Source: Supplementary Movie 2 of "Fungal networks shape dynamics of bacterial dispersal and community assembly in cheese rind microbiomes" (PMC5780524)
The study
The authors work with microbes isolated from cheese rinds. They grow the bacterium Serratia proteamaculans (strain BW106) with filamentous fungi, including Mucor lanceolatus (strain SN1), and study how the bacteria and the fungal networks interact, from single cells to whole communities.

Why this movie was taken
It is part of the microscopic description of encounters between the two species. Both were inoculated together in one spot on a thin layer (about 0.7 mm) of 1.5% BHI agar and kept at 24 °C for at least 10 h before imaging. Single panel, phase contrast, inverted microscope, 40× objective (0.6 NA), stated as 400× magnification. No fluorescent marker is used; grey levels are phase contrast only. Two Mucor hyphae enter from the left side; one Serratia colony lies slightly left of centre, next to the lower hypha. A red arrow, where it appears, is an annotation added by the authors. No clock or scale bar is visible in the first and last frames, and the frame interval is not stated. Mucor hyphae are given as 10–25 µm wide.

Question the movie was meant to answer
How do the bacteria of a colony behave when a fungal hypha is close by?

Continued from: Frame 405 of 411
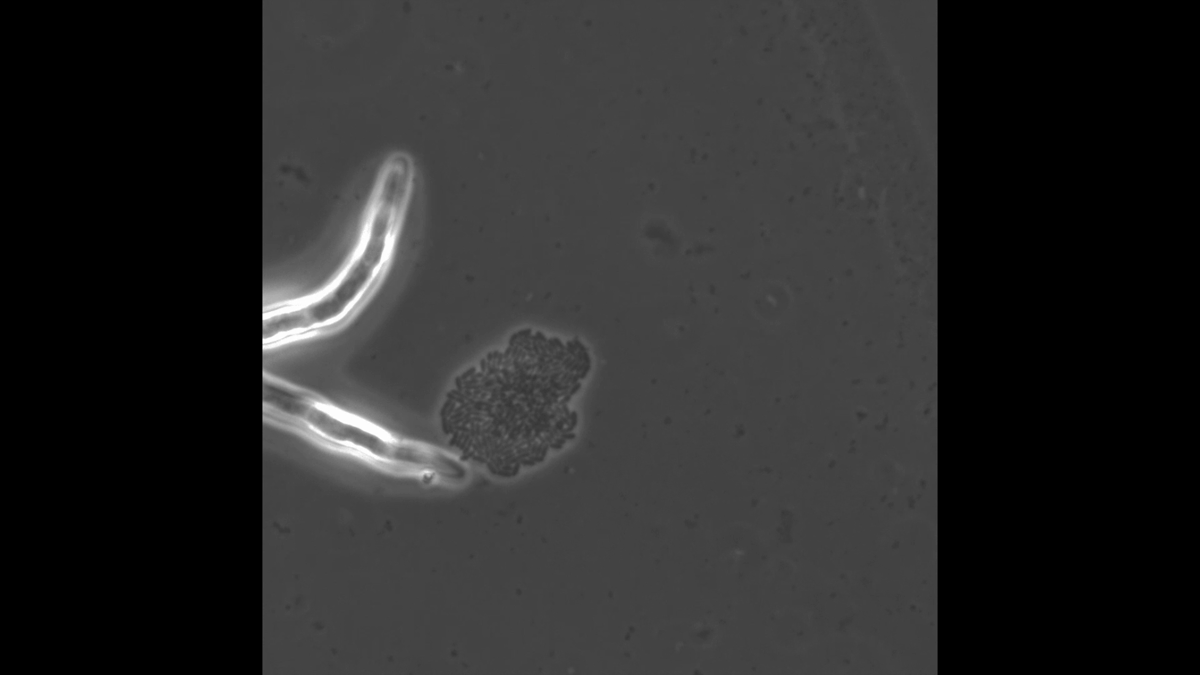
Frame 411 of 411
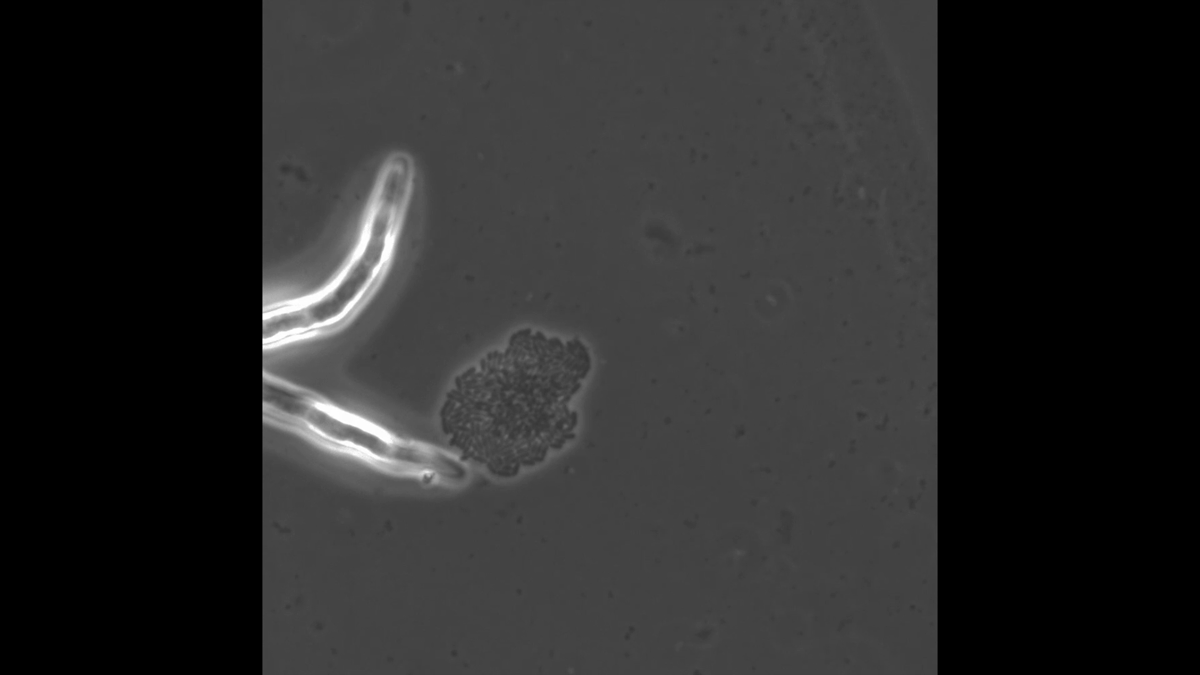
The Serratia colony ends the movie still packed, missing only the one corner rod that left it. Over these last few frames the released cell shifts by about a third of a cell length beside the edge of the strongly refractile part of the lower hypha. It lies close to the wall, where halo shows it only as a slight unevenness. It is therefore still on the fungus, only a few cell lengths from its old place in the colony. The rods at the corner keep their bearings, the gap to the fungal wall stays empty and neither Mucor apex advances.

The contrast between mobile cells at the hyphae and a still colony fits bacteria that are probably able to swim but mostly lack enough liquid. This movie does not show flagella or measure the film, so differences in motility between cells remain possible. Over this span, contact with a hypha frees one visible cell and not the colony.

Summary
Serratia grows by division into a packed colony, and the rods are probably held in place by surface tension in a thin water film on firm agar. A pale collar around each Mucor hypha, which along the lower one reaches the colony's corner, is probably a deeper liquid layer where a flagellated cell could swim. The frame interval is unknown, so times are frame numbers.

Two single bacteria move; everything else stays still. One rod is already beside the upper hypha's tip in frame 1. It slides back along the wall, turns repeatedly, reverses toward the tip (about frames 171–191), turns again and leaves view along the older hypha near frame 240. The other starts as the colony's corner rod. It turns slowly up to about frame 69, swings through about 40° by frame 80, hinged at its colony end, and breaks away between frames 98 and 99. On the lower hypha it moves back, then toward the apex until about frame 138, then about four cell lengths back by frame 186. From there to frame 411 it hunts within about one cell length of one place. The remaining rods keep their packing, and neither Mucor tip advances measurably.

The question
The movie answers it for one colony. Most bacteria do nothing visible when a hypha is close: outline and packing hold from frame 1 to 411. A single cell at the contact point behaves differently: it pivots, leaves and moves along the hypha, roughly ten times more from frame to frame than before it left. Reversals by both cells fit swimming better than steady flow or a fungal push. Flagellar swimming is known to fail when surface films become thin and disconnected (PMC4725831), and motile but not non-motile cells cross thin liquid films on an artificial bridge without any fungus (PMC9476585). A second recording from the study likewise shows a single cell running along a hypha and back beside a still colony. The movie shows neither flagella nor film depth, and has no hypha-free colony, so it does not prove the cause. Travel over more than ten cell lengths is seen only for the cell on the upper hypha, whose source is unknown.

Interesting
First, one corner rod leaves but its neighbours stay for the remaining 310 or so frames, beside an exit that is already in contact with the collar. Release may need each cell to enter the film, or only some cells may have active flagella. I am sure of the difference, unsure of its cause. Adding a microdroplet to the corner, with flagella stained and a non-flagellated mutant as control, would separate these.

Second, a rod is on the upper hypha from the first frame, before any cell leaves this colony. It probably left this or another colony earlier, or arrived along the fungus. Confidence is high that it is a moving bacterium, low about its origin. Fluorescent Serratia and a wider field would trace it.

Third, the released cell runs several cell lengths, then stays where the strongly refractile part of the hypha begins, although the other cell passes along its hypha freely. The film may change shape there, the cell may be attracted to something leaking from the wall, or it may be partly stuck. Confidence is high in the halt, low in the reason. Fluorescent tracking with a film dye, comparing chemotaxis mutants and inert glass fibres, would test this.

